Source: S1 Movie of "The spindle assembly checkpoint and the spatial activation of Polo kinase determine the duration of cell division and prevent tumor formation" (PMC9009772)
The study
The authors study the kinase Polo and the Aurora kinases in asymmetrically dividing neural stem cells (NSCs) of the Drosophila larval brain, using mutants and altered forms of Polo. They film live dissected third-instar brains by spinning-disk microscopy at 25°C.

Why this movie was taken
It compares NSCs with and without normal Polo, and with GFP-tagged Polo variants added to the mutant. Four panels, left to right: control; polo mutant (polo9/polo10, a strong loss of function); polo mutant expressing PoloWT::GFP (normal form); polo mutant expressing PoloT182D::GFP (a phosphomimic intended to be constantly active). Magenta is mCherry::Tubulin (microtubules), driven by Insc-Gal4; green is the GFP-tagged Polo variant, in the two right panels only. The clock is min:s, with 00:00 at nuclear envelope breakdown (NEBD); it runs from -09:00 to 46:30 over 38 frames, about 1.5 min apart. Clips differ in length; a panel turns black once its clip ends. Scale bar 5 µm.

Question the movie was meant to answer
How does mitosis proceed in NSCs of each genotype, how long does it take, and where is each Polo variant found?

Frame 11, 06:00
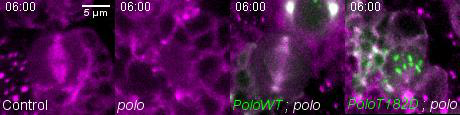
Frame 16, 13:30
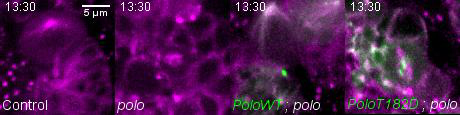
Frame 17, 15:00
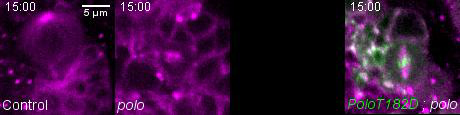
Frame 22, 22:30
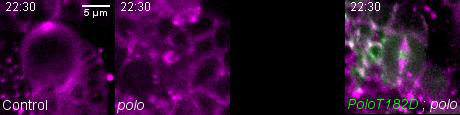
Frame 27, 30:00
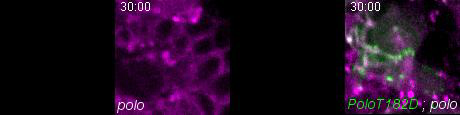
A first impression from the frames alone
The first T182D half-spindle grows from the basal side, reversing the usual centrosome dominance. Frames: at 06:00-07:30 the tubulin wedge narrows to a tip on the lower side, and an opposite pole is clear only about 12:00. At 30:00-40:30 the smaller daughter forms on that lower side and the larger one above. Established: in normal neuroblasts the apical centrosome, kept by the large daughter, is active first, as in the control here (apical focus at -09:00, basal one at -01:30). Inference: T182D may weaken the apical centrosome more than the basal one, or abolish or invert the asymmetry, so the spindle starts from the wrong pole. The notes describe a one-sided start but do not link it to daughter fate.

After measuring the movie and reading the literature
One-sided spindle start faces the small daughter
In the one fly brain stem cell filmed living on a permanently "on" form of the kinase Polo, the division spindle first had a single pointed end, on the side that became the small daughter, and the opposite end appeared three to six minutes later; one cell cannot show whether the normal order of the two ends is reversed or simply lost.

Three tests needed to claim a reversed centrosome order cannot be run here: scoring many cells, a centriole-age marker, and the full z-stack. What follows concerns one cell.

A fly neural stem cell normally enters division with one dominant centrosome at the apical side, which stays with the large daughter; the basal one, bound for the small daughter, becomes active just before nuclear breakdown. The control cell shows this: a saturated upper aster from -09:00, a distinct lower one from about -01:30 to 00:00.

In the PoloT182D; polo cell (1 of 1), faint tubulin foci lie on both sides of the nucleus before and at nuclear breakdown and fade by 04:30; the lower is brighter, but bright tissue adjoins it. From 06:00 a wedge forms with its only tapered end on the lower side and kinetochores scattered around its blunt upper end. An upper pole appears between 10:30 and 13:30, as kinetochores gather onto the spindle. The asymmetry is mainly one of shape: split evenly, the wedge's lower part is only 1.7 to 1.9 times the upper (from the widths). The axis stays within 17 degrees of vertical, and the small daughter, about 2.7 µm, forms below. The observation therefore holds in this cell.

The interpretation is undecided. A random order would be basal half the time. Randomness is expected: in another polo allele combination, interphase centrosome activity is lost and centrosome position randomised, and excess Spd2 randomises centriole inheritance. The paper's images and table show weak T182D at centrosomes. With endogenous Polo present, the T182D cell shown has two asters and a normal spindle at 03:00. The one scorable T182D; aurA cell shows microtubules on both sides of the chromosomes from the start, so the count across T182D cells is 1 of 2, with different genotypes.

A pole outside the displayed plane is possible: the wedge already spans most of the later spindle length, and stable total tubulin does not exclude a swivel in depth. The Methods do not say whether single planes are shown.

The source prints the 07:30 wedge in Fig 2C, but the passages I read mention neither the one-ended start nor its direction. My reading, inferred rather than tested, is that apical dominance is lost with weak centrosomes and the basal start is chance. What is left as new is one example of a delayed pole linked to daughter side; true inversion stays at about 8%.

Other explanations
(1) True basal bias, T182D harming the apical centrosome more (about 8%). For: lower focus brighter before NEBD and the first pole basal, 1 of 1 cell. Against: lower focus contaminated by bright tissue; 1 of 2 scorable T182D cells overall does not show it; no centriole marker. (2) Upper pole or half out of the displayed plane from 06:00 to 10:30 (about 18%). For: 1 µm z spacing, and the Methods do not say whether the movie is one plane or a projection; the wedge already covers most of the later spindle length (27 of at least 34 px); stable total tubulin could also arise if the spindle swivels so that one half enters as the other leaves. Against: chromosomes on the upper side and the cell outline stay in view, kinetochores are spread across the axis until the second pole appears, drift is small. (3) Both centrosomes at first on the lower side, or a chromatin-driven spindle focusing one pole first (about 9%). For: weak asters, wedge resembles a monopolar spindle. Against: faint foci on opposite sides at NEBD; not excluded without a marker. In-plane rotation between wedge and anaphase is rejected for 07:30 to 16:30 by the measured angles, and by eye up to anaphase.

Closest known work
Nearest: PMC7433902 (opened): in wild-type neuroblasts the apical daughter-centriole centrosome stays active and the basal one matures in prophase; polo1/polo16-1 neuroblasts lose interphase centrosome activity and randomise centrosome position, so apical and basal cannot be told apart. Same: reduced Polo removes the apical-first order. Left as new: one T182D cell in which a delayed second pole is linked to the side of the large daughter. PMC10074082 (opened): excess Spd2 inactivates interphase centrosomes and randomises daughter-centriole inheritance (50.0%, n=12; 65.2%, n=23); different gene, no pole order in the passages read. PMC9555638 (opened): hyx loss lowers centrosomal Polo and AurA and disturbs spindles; not Polo variants. PMC3154949 (not opened, search summary): monopolar spindles in polo mutants. PMC9009772 (source, opened): prints the cell, does not discuss it.

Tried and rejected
In-plane spindle rotation: rejected. Stage drift or focus loss: not supported. Upper centrosome absent: not supported, faint upper focus before and at NEBD. My earlier statement that the lower side held over 25 times more tubulin was dropped because it depends on where the cell is divided; an even split gives about 1.7 to 1.9 times. My earlier statement that kinetochores form a plate was dropped: spread along the axis did not fall. Later the lower half still measures larger (22:30 8,082/13,153; 24:00 6,166/15,510), probably tissue in the lower window, so this measure has a downward bias. polo-only cell: compact blob, no readable first pole. Upper-right cell in S2 Movie: too small to score. Automatic kinetochore measure in S2 Movie contaminated and unused. Automatic wedge mask merged with tissue below at 01:30-06:00; judged by eye.

